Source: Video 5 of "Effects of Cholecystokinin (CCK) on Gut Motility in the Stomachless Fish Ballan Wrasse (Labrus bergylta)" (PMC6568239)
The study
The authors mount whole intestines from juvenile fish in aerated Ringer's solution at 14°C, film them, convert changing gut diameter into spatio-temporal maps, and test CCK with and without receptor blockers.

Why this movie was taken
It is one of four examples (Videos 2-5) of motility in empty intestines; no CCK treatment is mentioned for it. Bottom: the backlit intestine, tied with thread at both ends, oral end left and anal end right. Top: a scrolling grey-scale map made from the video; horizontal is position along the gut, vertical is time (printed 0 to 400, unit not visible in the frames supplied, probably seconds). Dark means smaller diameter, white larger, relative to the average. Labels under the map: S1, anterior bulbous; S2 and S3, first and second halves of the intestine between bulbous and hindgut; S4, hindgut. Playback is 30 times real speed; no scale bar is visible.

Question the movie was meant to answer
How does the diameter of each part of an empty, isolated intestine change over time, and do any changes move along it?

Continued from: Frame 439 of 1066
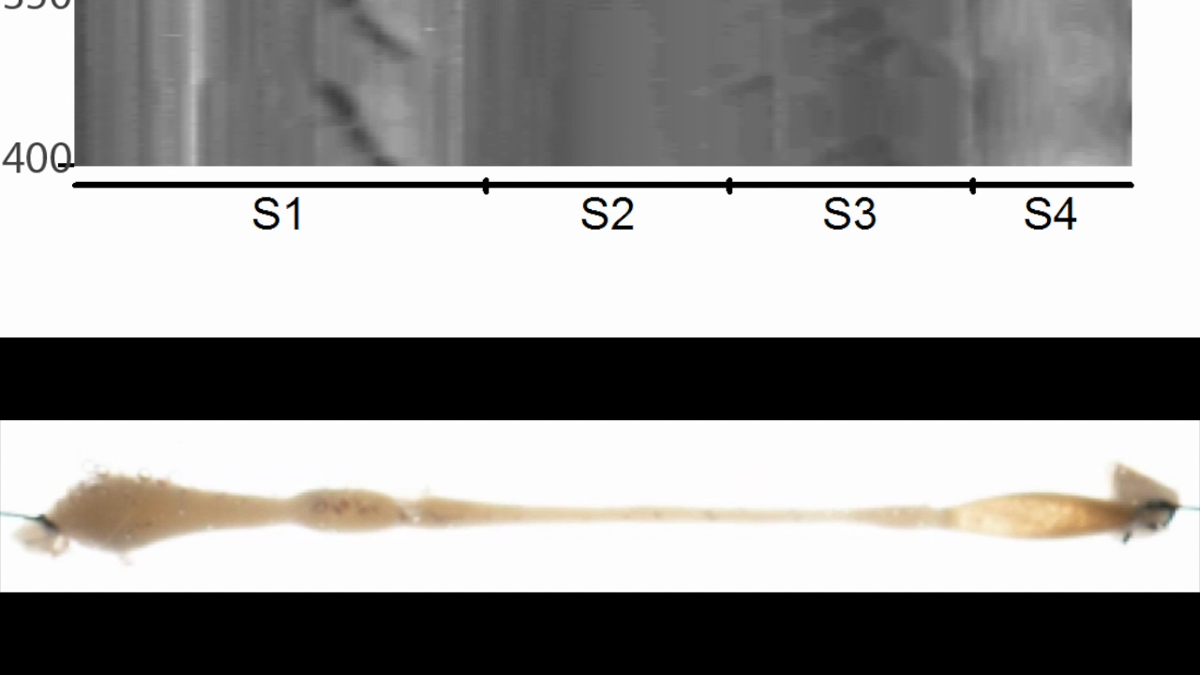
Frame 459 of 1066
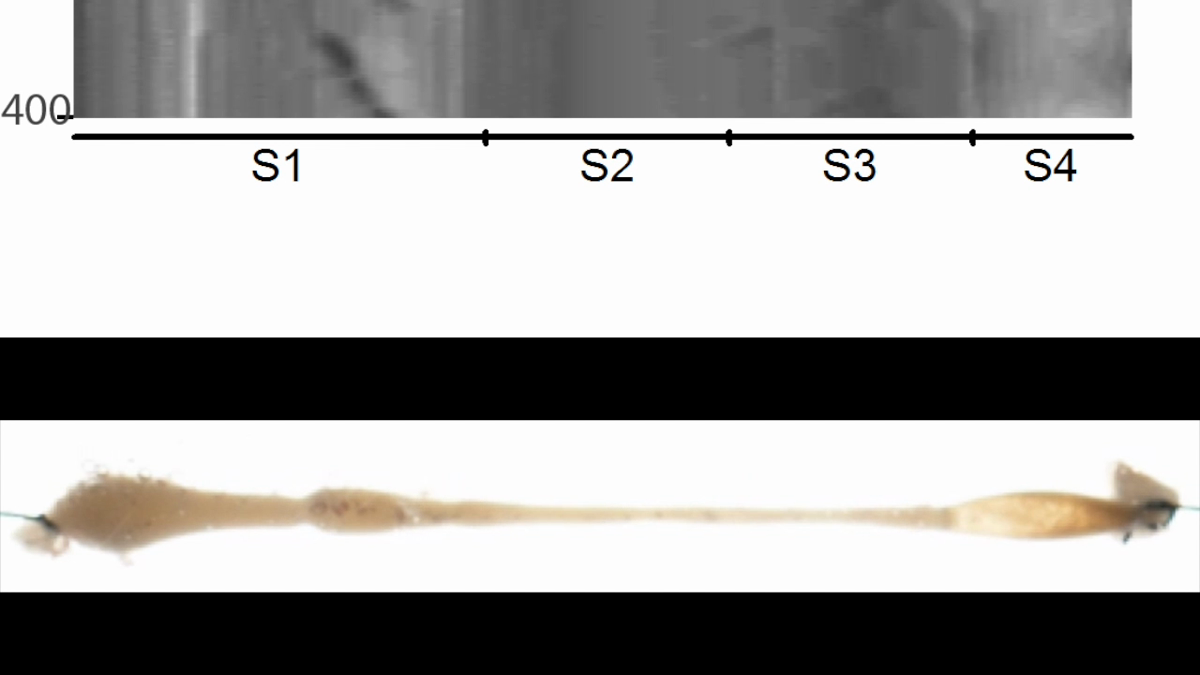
The anterior segment keeps driving its contraction analward, and the wall gives a useful check that the ring itself propagates. The waist advances into the proximal bulge and closes on a cluster of dark spots that barely moves. If those spots lie in the wall, successive bands of circular muscle are contracting in turn, rather than longitudinal shortening dragging a fixed waist along.

The older wave crosses from S1 into S2. The constriction at the bulge's far end loses its sharp edge because it has moved on: a shallower narrowing now lies a little further analward, near the S1-S2 border. Its depth falls as it enters the thinner gut, but it does not stop. The pocket's far exit therefore opens as the new ring advances, which would favour pushing its contents onward over mixing alone.

The distal midgut slims slightly as its remaining swelling flattens. The hindgut widens by no more than a few percent, so any transfer is too small to establish.

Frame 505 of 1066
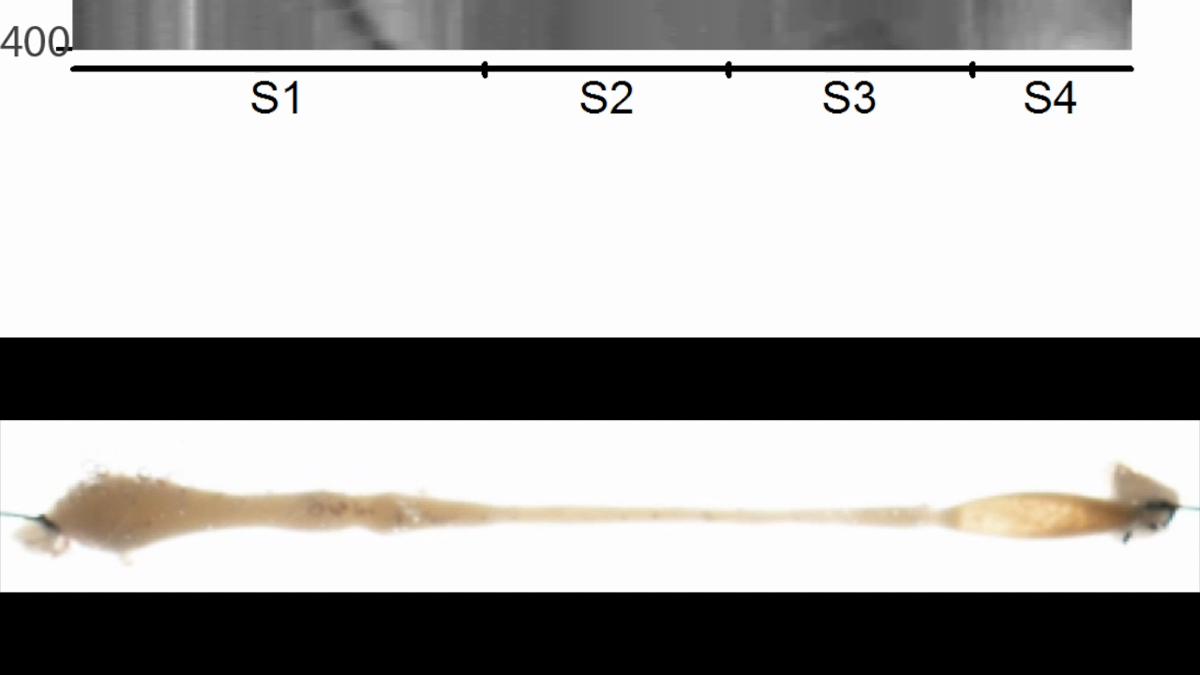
The anterior segment's contraction has travelled through most of the proximal bulge, and the wall relaxes behind it. The waist begins just oral to the cluster of dark spots and ends at its analward edge, while the spots hardly move. Loose contents would probably have been swept ahead of the ring, so this favours marks in the wall, with neighbouring bands of circular muscle contracting and relaxing in turn. Longitudinal shortening alone would not carry a waist past them.

The pocket ahead shrinks to a short, round remnant as the gut behind the ring broadens. The narrowing near the S1-S2 border leaves that border and runs into S2, where it still reduces the width by roughly a fifth to a quarter, so the taper behind it fills out again. Some contents were probably pushed on, although others may have slipped back through the waist and helped refill the relaxed wall.

Farther along, the midgut stays slender. The neck before the hindgut becomes a little more distinct beside a faint distal swelling as a wave begun some 130 units earlier reaches the hindgut border. The hindgut does not clearly widen, so that arriving wave moves little or no fluid across.

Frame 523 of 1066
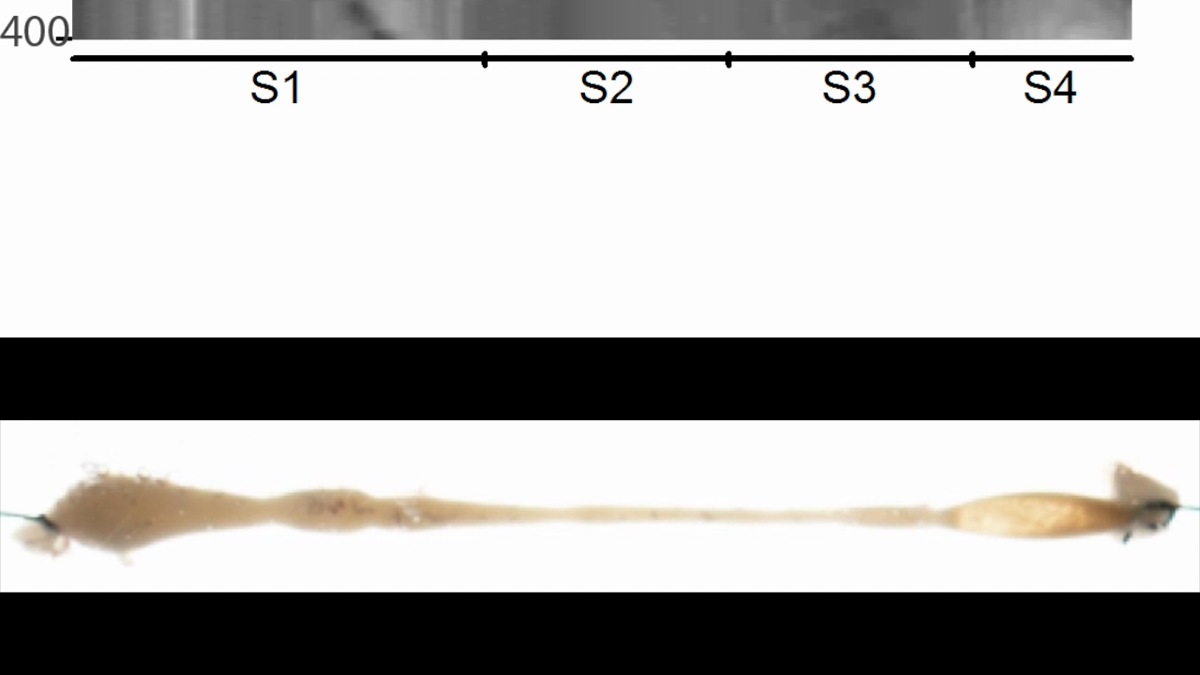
The anterior segment starts a new circular contraction while the previous one is still travelling. A shallow narrowing appears in the taper behind the bulbous, well oral to the dark spots, then deepens into a definite waist and creeps a short way analward. The spots stay almost still while the gut around them swells into a rounded pocket. That wall was behind the previous ring, so it relaxed and refilled before the next ring reached it, probably receiving contents pushed ahead of the new waist or let back as the old one loosened.

The previous waist, past the spots' analward edge, merges into the taper and is hard to see in outline, but the gut there is still narrowed by about a quarter. The ring is therefore nearing the S1-S2 border rather than dying out; in the map its band, begun near 152, crosses that border with a small step. The wave before it is in S2, as a shallow narrowing of about a fifth.

The distal swelling is at most slightly fuller, and the hindgut keeps its width. The anterior pacemaker is still active and its waves still cross, but this cycle shows no clear distal transfer.

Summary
This isolated gut generates its own motility. A rhythmic source in S1, probably pacemaker cells shaped by enteric neurons, starts circular contractions that travel analward and move residual fluid. The map's 0 to 400 covers the whole recording, so it scrolls ahead of the gut: frame 523 is only about 195, and the gut shown alone afterwards supplies the rest. Times below are in map units.

S1 waves recur every 36 to 37 units from start to finish. Until about 75, fluid shuttles through the distal midgut against a narrow neck. The hindgut widens in steps near 20, 45 and 80 to 100, each time as the distal pocket collapses, and then stays broad. Treated as round tubes, midgut plus hindgut keep a nearly constant volume while the hindgut about doubles, consistent with transfer through a relaxing junction, although lower hindgut tone could contribute. Contractions cross to the hindgut border in roughly 130 to 140 units, fastest through the midgut. Their depth in S2 then shrinks gradually. From about 240 they falter at the S1-S2 border; waves begun after about 264 fade within the proximal bulge. S1 still fires, and S3 shows weak patches, to the end.

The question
The movie answers this partly, but clearly for travelling contractions. The bulbous proper shows little reliable diameter change. The rest of S1 narrows rhythmically and its rings move analward (frames 101 and 149; also 439 to 505). S2 carries these waves until about 240, including those at frames 413 to 523; narrowing there falls from about a third of the width to an eighth, then becomes undetectable. S3 first widens and empties with fluid, then shows shallow travelling narrowings and weak patches. S4 mainly undergoes one sustained, stepwise widening of more than half (compare frames 1 and 281). Spread therefore changes more than rhythm. Absolute diameters and speeds remain unknown; if playback is 25 to 30 frames a second, one map unit is about 3 seconds, not one. One gut cannot show whether the decline is typical.

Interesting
1. S1 rhythm outlasts visible propagation. The ring keeps its depth in mid-S1 to the end, but at the bulge's far end it shrinks wave by wave. Weaker muscle coupling, weaker enteric drive, or less stretch as S2 empties could separate the two. The loss is clear, its cause uncertain. Record electrical activity or calcium on both sides, with and without tetrodotoxin, and refill the gut to test stretch.

2. The wall redistributes its length. Between frames 101 and 523 the proximal spots and midgut marks drift orally by about 3% of the gut length, as does the hindgut neck: S1 shortens by about a tenth, S2-S3 keep their length, and the hindgut lengthens by about a fifth. Longitudinal tone in S1 and hindgut filling could both act; mounting creep could contribute. I am moderately confident. Track carbon marks on the wall while measuring longitudinal tension.

3. S3 activity continues across a quiet S2 and stays on schedule: the last chains reach the hindgut border about 140 units after their S1 waves began, as the visible waves did. A signal probably still crosses S2, though an entrained S3 oscillator is possible. Each late patch leans slightly the other way, as if brief oral-going ripples ride on the anal-going wave; ballan wrasse guts do show ripples in either direction (PMC7877642). My confidence is moderate, because the patches are faint. Cut or ligate between S2 and S3 and see whether the S3 rhythm persists.

